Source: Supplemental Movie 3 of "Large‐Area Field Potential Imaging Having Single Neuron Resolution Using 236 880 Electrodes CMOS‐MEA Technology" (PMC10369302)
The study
The authors use a very dense microelectrode chip to record electrical activity in brain slices, human iPSC-derived neurons, rat sensory neurons and human brain organoids, and test responses to compounds.

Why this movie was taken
It belongs to the analysis of axonal conduction in a single, spontaneously firing dorsal root ganglion (DRG) neuron, in a culture from adult male Wistar rats; no drug is mentioned for this recording. It is not a light-microscope image: each pixel is one electrode (11.22 µm wide, 0.25 µm gaps) in a block of 235 × 252, and the axes count electrodes. Colour is extracellular voltage, from -50 µV (dark blue) through 0 (green) to +50 µV (dark red). The map is an average of 1167 firings, aligned to the firing of the cell body and covering 3 ms before and 3 ms after it. The printed clock runs from 0.10 to 6.10 ms, so soma firing should fall near the middle.

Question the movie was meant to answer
Where and when does voltage change across the array around the time the cell body fires, and along what route, if any, do signals travel?

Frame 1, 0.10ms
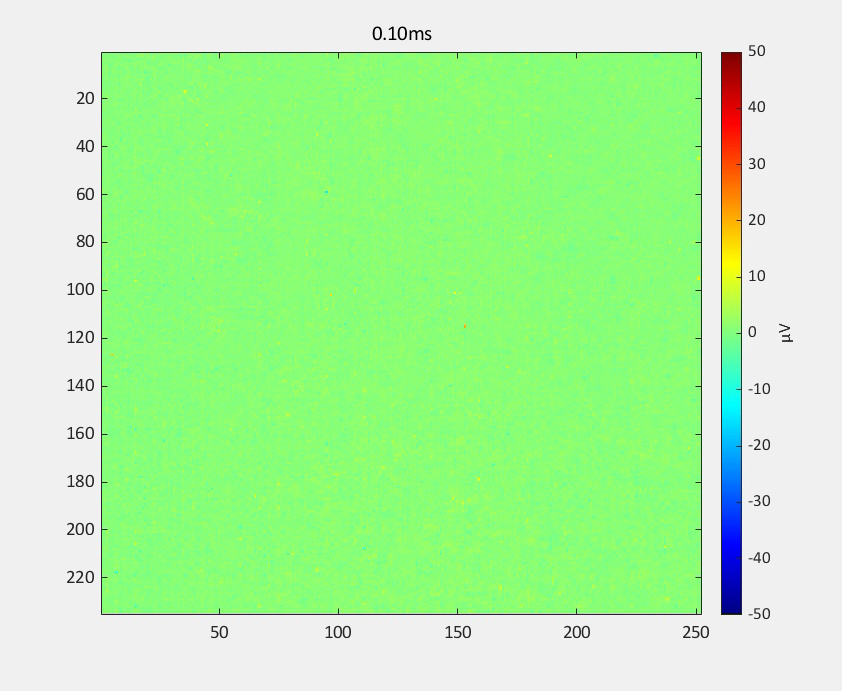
A single adult rat sensory neuron is electrically quiet here, about 3 ms before its cell body fires. In the animal, a DRG neuron carries touch, temperature or pain signals along an axon that leaves the soma as one stem and splits into a peripheral and a central branch. In culture it has lost those targets and regrows neurites, probably unmyelinated, across the electrodes.

When a patch of membrane fires, sodium channels open and positive charge rushes in, so the fluid outside turns negative. Current leaving neighbouring membrane makes the fluid there positive. On the usual polarity, a travelling spike should therefore appear as a moving negative spot led by a weaker positive one. The array spans roughly 2.7 by 2.9 mm, enough to follow an axon far from its soma. Averaging 1167 firings keeps only voltages locked to somatic firing. It can show whether spikes start at the soma or reach it from a neurite, but if different firings start in different places, the average lays them on top of each other.

At present nearly all electrodes sit close to 0 µV. The few deviating ones are isolated and form no line or cluster, so they are probably noise or fixed electrode offsets. No spike is detectable yet on any branch, although slow subthreshold depolarisation could be under way and escape extracellular detection.

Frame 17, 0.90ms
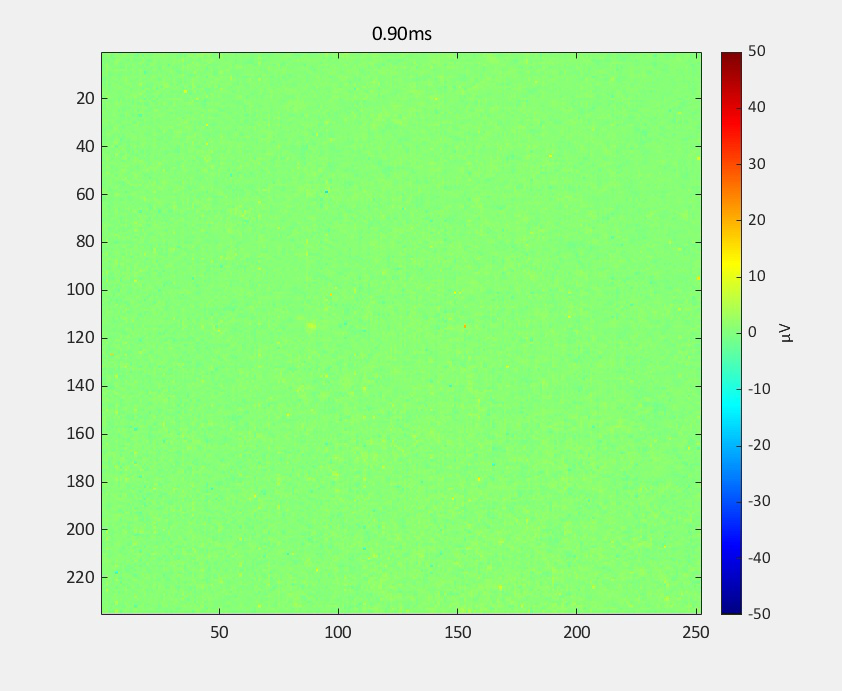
One small patch of neuronal membrane has begun to pass current, about 2 ms before the expected somatic firing. A faint positive spot emerges near mid-array from about 0.7 ms and is clearest at 0.90 ms, at under about 10 µV, across some three or four electrodes, or 45 µm.

On the plotted polarity this would be outward current, as when membrane is charged by current flowing inside the cell from a depolarised region. Such charging needs a source, yet no negative spot marks inward current anywhere nearby. A lone positive spot that grows smoothly, with nothing leading into it, is easier to explain if the display has its sign reversed: a local depolarisation is then drawing sodium current through the patch on its way to threshold. An incoming spike on an axon too thin to detect cannot be excluded.

The patch is small enough to be a stretch of neurite, and it is active far too early for a cell body that fires near 3.1 ms, so it is probably not the soma. No route is visible yet.

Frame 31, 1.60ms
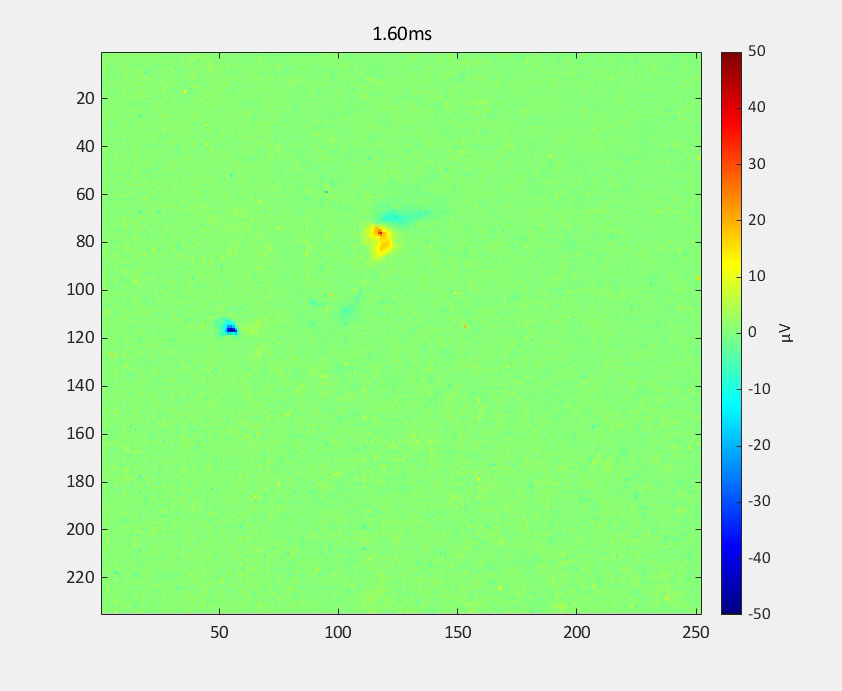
The neuron has fired an action potential in a neurite, and it is spreading in opposite directions about 1.5 to 2 ms before the expected somatic firing. The early positive spot grows to roughly 45 µV by 1.20 ms with no negative signal before it, as expected where a spike starts. Positive signals then leave it along opposite paths, covering about 10 electrodes per 0.1 ms, or roughly 1 m/s. That is fast for thin axons: cultured rat sensory axons on a similar array averaged 0.35 m/s (PMC9058065), so this one may be large.

Each positive signal follows a weaker negative one, and a faint negative phase returns after it along one path. Axons normally give a positive, large negative, then positive signal, from charging, sodium and potassium current (PMC6504789). This is that waveform upside down, so the display is probably inverted, with positive marking inward sodium current.

A short side branch also appears beside the starting site. Its near part fires at 1.30 ms, and a compact spot beyond it is charged to about −15 to −20 µV until 1.50 ms.

Along the shorter path, an intense negative spot stays in place from 1.50 to 1.60 ms. With an inverted sign, the arriving spike is charging membrane strongly there, perhaps an ending or a swelling.

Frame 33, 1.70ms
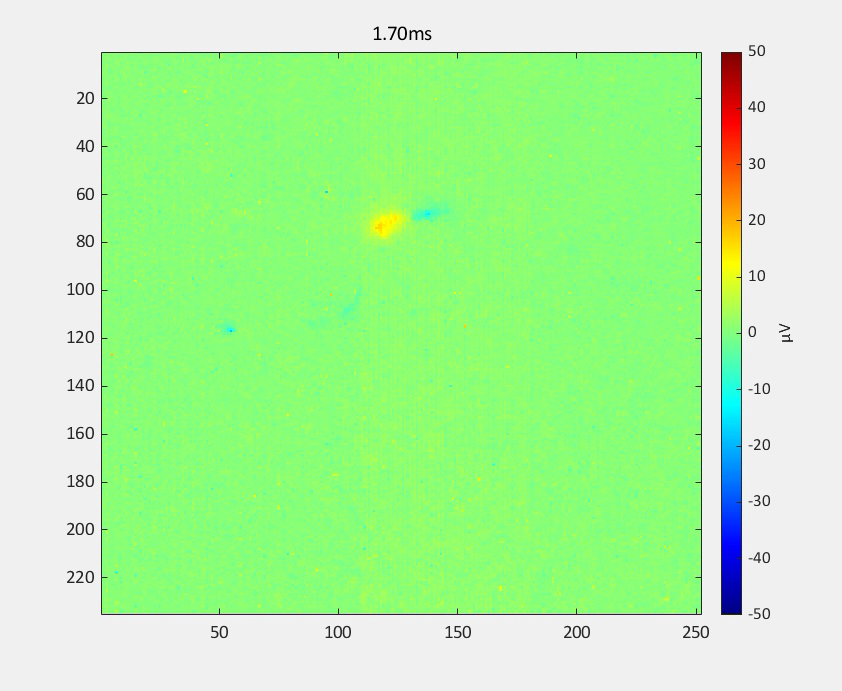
The spike is still advancing along one neurite, while on the opposite path it seems to have stopped. On the first, the positive signal rounds a bend, leaving the membrane it occupied at 1.60 ms and entering the stretch that was negative then, while the negative signal shifts further ahead. With the inverted sign, each segment is first charged by outward current and then opens its own sodium channels. The centre moves about 7 electrodes, near 0.8 m/s, close to the earlier speed. Its peak falls from about 30–40 to below 20 µV, perhaps because of weaker contact with the electrodes.

On the other path, the intense negative spot collapses to roughly −15 µV without turning positive. A neurite ending or a site of conduction failure fits this, charged passively without firing. The side branch's compact spot has also nearly gone without reversing.

The faint negative trail between the two paths is probably repolarising axon. The soma remains unidentified.

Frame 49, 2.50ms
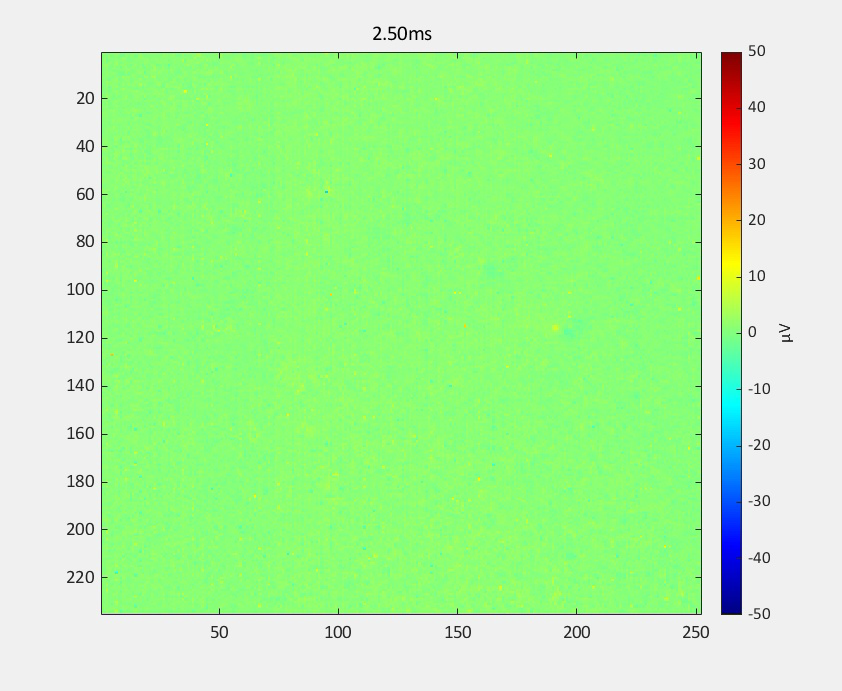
The spike keeps regenerating along one neurite, travelling about 1 mm in 0.8 ms. That is roughly 1.3 m/s, fast compared with the 0.35 m/s average reported for cultured rat sensory axons (PMC9058065). This neurite may be thick or partly wrapped by Schwann cells, but its speed alone cannot tell. Its positive peak rises to about 40 µV at 1.80 ms, weakens, recovers near 2.30 ms and is only about 10 µV now, so the earlier drop was not decay; electrode contact or neurite calibre probably varies. Negative current usually leads the peak, and a faint negative patch lingers about 0.3 ms behind it. This three-phase order supports an inverted display: charging, sodium entry, then potassium-driven repolarisation.

The stationary spot on the opposite path turned positive by 1.80 ms, at roughly 10 µV, then faded after 2.10 ms. The side branch's compact spot reversed too, at only about 2 µV. That membrane may have fired weakly and late, or simply discharged passively at neurite endings. No clear onward spike emerges, and no somatic spike is identifiable yet.

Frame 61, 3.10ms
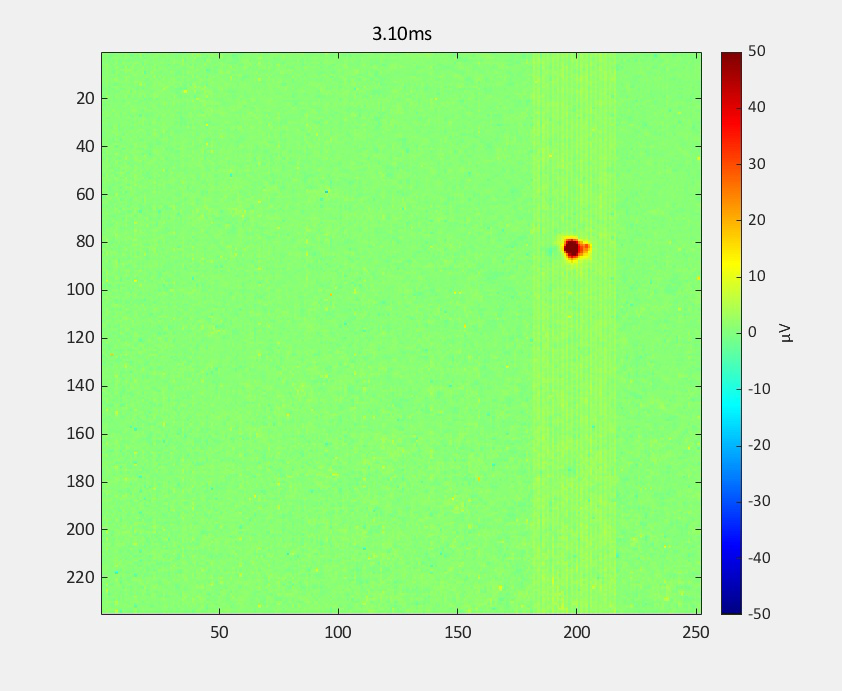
The cell body now appears to fire, about 2 ms after the spike began in a neurite. The strongest and broadest signal so far exceeds +50 µV at 3.10 ms, the expected moment, across roughly 80 µm, plausible for a large DRG soma plus its surrounding field.

The neurite spike faded to about 10 µV at 2.50 ms, then rose sharply to nearly 50 µV at one small spot at 2.70 ms and was nearly gone by 2.80 ms. Faint activity then emerged about 0.35 mm away and grew from 2.90 ms. Conduction through that gap at 1–2 m/s would fit the timing, but no route is visible. The smaller lobe beside the soma may be its stem axon, delivering the spike.

Once it takes off, the soma goes from about 15 to 50 µV within 0.1 ms. With the inverted sign this is sodium entry through a large membrane. The striped band is probably readout crosstalk, not neurites.

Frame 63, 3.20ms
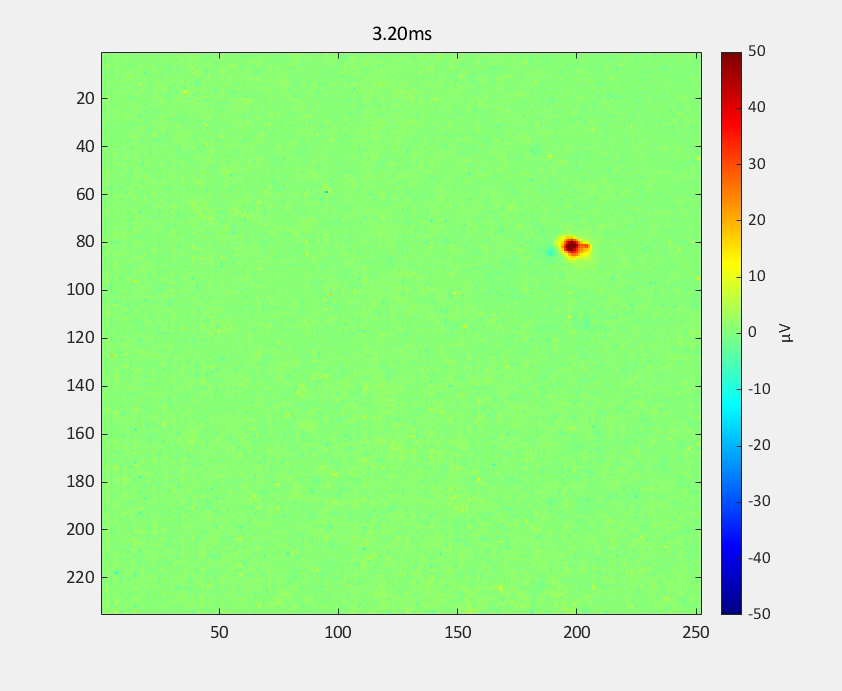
The cell body has probably just passed the peak of its sodium current, with the inverted sign, but most of its membrane is still active. The core above about 45–50 µV shrinks from roughly 6 to 4 electrodes across, while the weaker surround contracts only slightly. A neurite patch is past its peak within 0.1–0.2 ms; the soma stays strong for longer, as expected from its large membrane and the slow sodium channels known in many DRG neurons.

The lobe beside the soma remains active at about 30 µV, which fits an attached stem but not clearly an incoming spike, since it did not lead the soma. On the opposite side, about 0.1 mm from the soma's centre, a faint negative spot deepens to roughly −7 µV. It may be a neurite being charged by the soma before firing, or just return current. No outgoing spike is visible yet.

The striped band has vanished in one step, supporting readout crosstalk.

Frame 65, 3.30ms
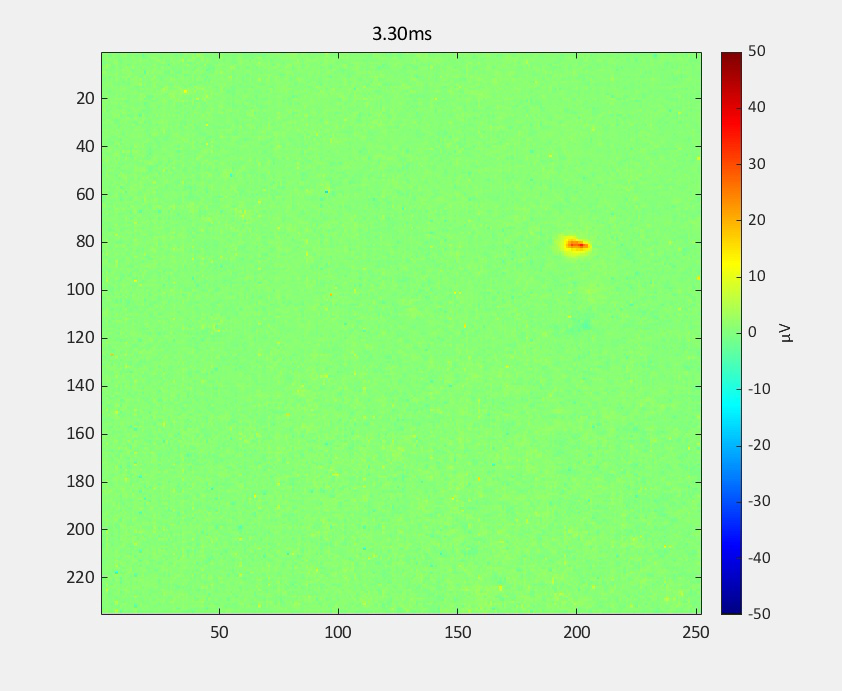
The cell body is leaving its spike peak, and a spike may now be heading out into the neurite that was active just before the soma fired. Over the soma, the signal halves within 0.1 ms, from above 50 to about 25–30 µV, probably because sodium channels are inactivating while potassium channels open.

The lobe beside it holds at roughly 30–35 µV and is now the strongest point. This late, prolonged activity weakens my idea that the stem delivered the spike there; the stem may instead be invaded after the soma, or the lobe may be part of the same cell body.

The negative spot on the opposite side has gone, with only a faint positive fringe nearby, so firing there is unproven. About 0.4 mm from the soma, a faint negative patch deepens to about −5 µV. It sits on the same small site that fired sharply at 2.70 ms. A fainter positive patch, some 2–3 µV, lies between it and the soma. With the inverted sign, this order suggests a spike leaving the soma and charging that membrane again from the other side, but it needs to be seen moving.

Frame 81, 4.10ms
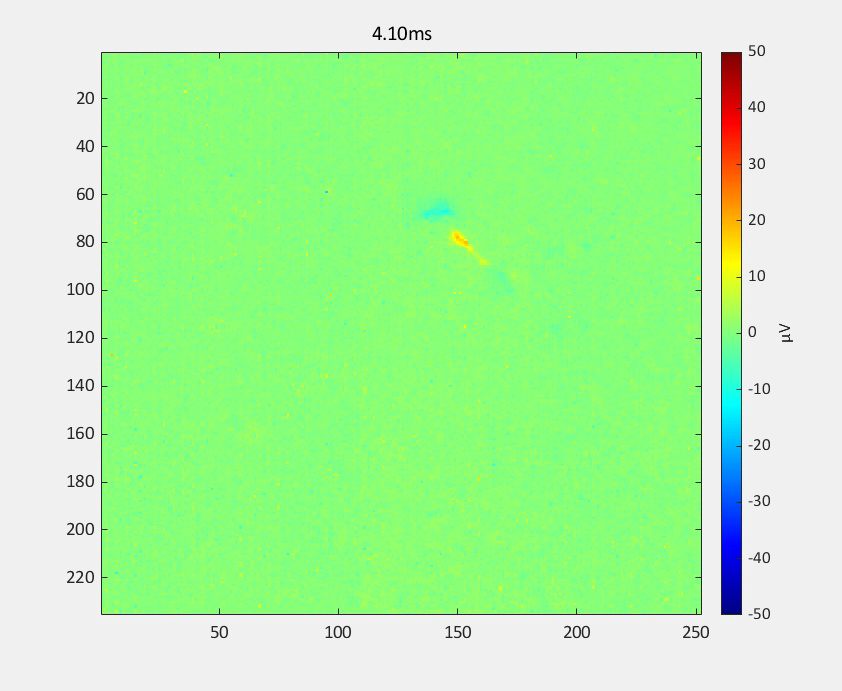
The neuron is sending an action potential outward, and it runs along the very neurite that carried the earlier spike inward. At 3.40 ms the site that fired at 2.70 ms fires again, at about 40 µV. The spike then passes, in reverse order, the places active from 2.50 back to 2.00 ms, covering about 0.8 mm in 0.7 ms. Its speed, near 1.15 m/s, matches the incoming 1.25 m/s.

One axon near the soma can hardly fire, recover and fire again within 0.7 ms. The average therefore probably mixes two kinds of firing: some starting far out and running in, others starting at or near the soma and running out. A spike reflecting from the soma back into the axon is known from a C-fibre model (PMC4686302), so it remains possible.

The axon shows all three phases: a negative patch ahead, positive firing membrane, and a weak negative one behind. This strengthens the inverted-sign reading.

The soma lingers near 10 µV until 3.70 ms and fades by about 4.1 ms, while the lobe is already faintly negative by 3.60 ms. The lobe is thus more likely adjoining stem, with a briefer spike. On the soma's other side, the spot charged at 3.20 ms turned weakly positive at 3.40–3.50 ms, perhaps a short second process.

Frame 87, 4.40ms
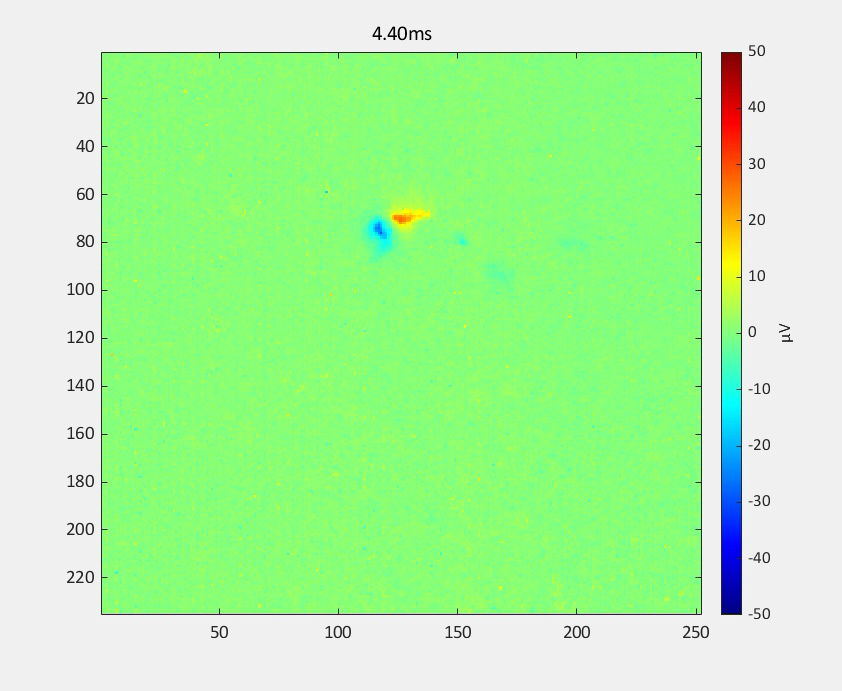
The neuron keeps sending its outgoing spike back along the neurite used on the way in, each stretch charging first and then opening its own sodium channels (with the inverted sign). The positive peak turns the same corner that the incoming spike turned at 1.90–2.00 ms and runs away from the soma side, covering about 0.35 mm since 4.10 ms. That is roughly 1.2 m/s, unchanged from before, so conduction has not failed or clearly slowed at the turn.

One patch shows the sequence sharply: it reaches nearly −45 to −50 µV at 4.20 ms, then about +45 µV at 4.30 ms. Strong charging current here is followed by firing, so an intense negative spot alone is not a sign of conduction failure. The same patch was unusually strong at 1.80 ms, so the strength probably belongs to the place: close electrode contact or a thicker neurite. By 4.40 ms the charging zone bends ahead of the peak, toward the bend already crossed at 1.60–1.70 ms.

Behind the spike, weak negative patches of about −5 to −10 µV linger where membrane has already fired, probably as potassium current repolarises it. The soma is also faintly negative at 4.30–4.40 ms, so its own repolarisation is probably just detectable.

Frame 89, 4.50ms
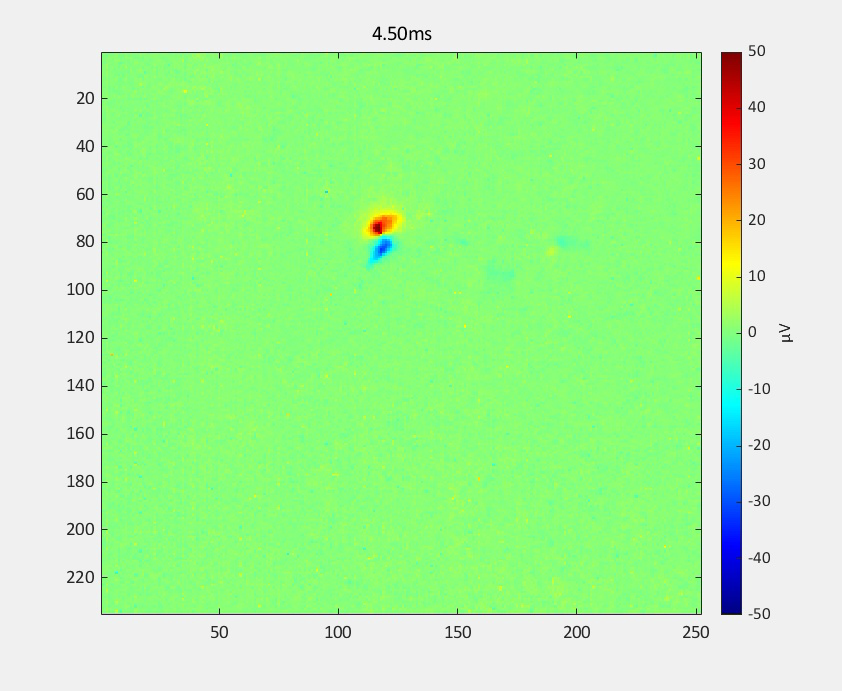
The outgoing spike has entered the bend that the incoming one crossed at 1.60–1.70 ms, and conduction carries through it in this direction too. Taking the sign as inverted, the patch that was being charged at about −30 µV at 4.40 ms has opened its sodium channels, with a peak near +50 µV. The membrane that fired then is almost back to baseline. The peak moved roughly 0.12 mm in 0.1 ms, about 1.2 m/s, so the bend has not visibly slowed it.

Current spreading inside the axon now charges the next stretch to about −30 to −35 µV, centred some 0.1 mm ahead, with a tapering tail along the neurite's known course. The bend was strong on the first pass as well, at about 40 µV, which fits closer electrode contact or a thicker neurite there; only one charging zone is visible, so a branch point is not supported.

Most lingering negative patches behind are fading, as expected when repolarisation ends. Over 0.8 mm back, at the edge of the soma, a small negative spot and a fainter positive one appear side by side. They lie where a short process seemed to fire at 3.40–3.50 ms, so they may be late activity in it, but they are too weak to call.

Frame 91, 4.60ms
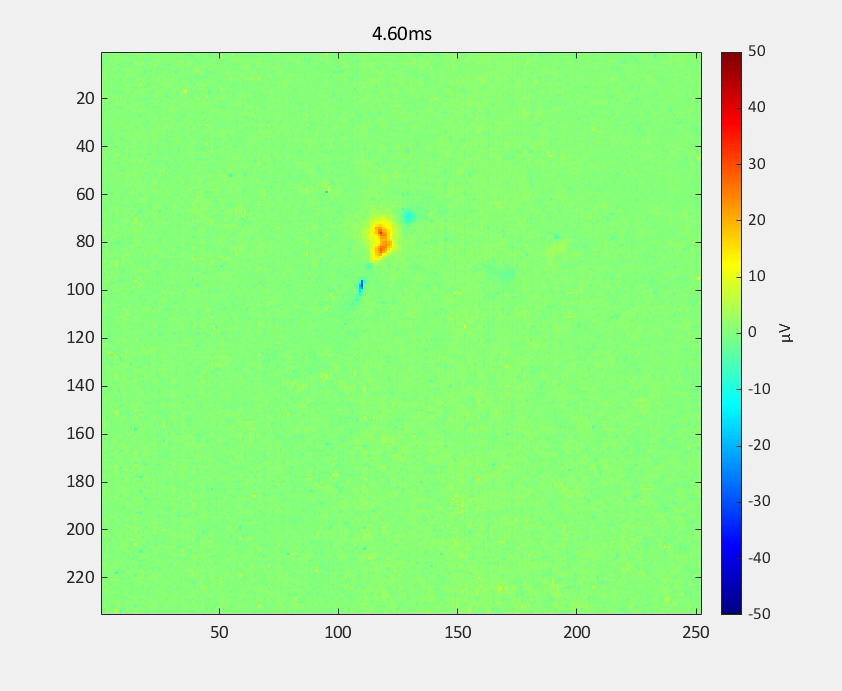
The outgoing spike has advanced past the bend into the stretch that was being charged at 4.50 ms. Taking the sign as inverted, that stretch has switched from about −30 to about +25 to 30 µV, as its sodium channels opened. The bend membrane has dropped from about 50 to 30 µV but is still active, so two peaks overlap and the active zone's centre shifts only about 0.07 mm. Its front advances roughly 0.1 mm, so this probably reflects a longer-lasting current at the bend rather than slowed conduction.

Ahead, the neurite charges along a line only two or three electrodes wide, reaching about −40 µV or beyond, with a faint curved tail marking its probable course. Such a sharp signal fits a thin neurite pressed closely to the chip. Weak signal between it and the active zone may mean poorer contact there.

Behind, the membrane that fired around 4.40 ms turns about −10 µV, consistent with potassium-driven repolarisation. There is still no clear branch.

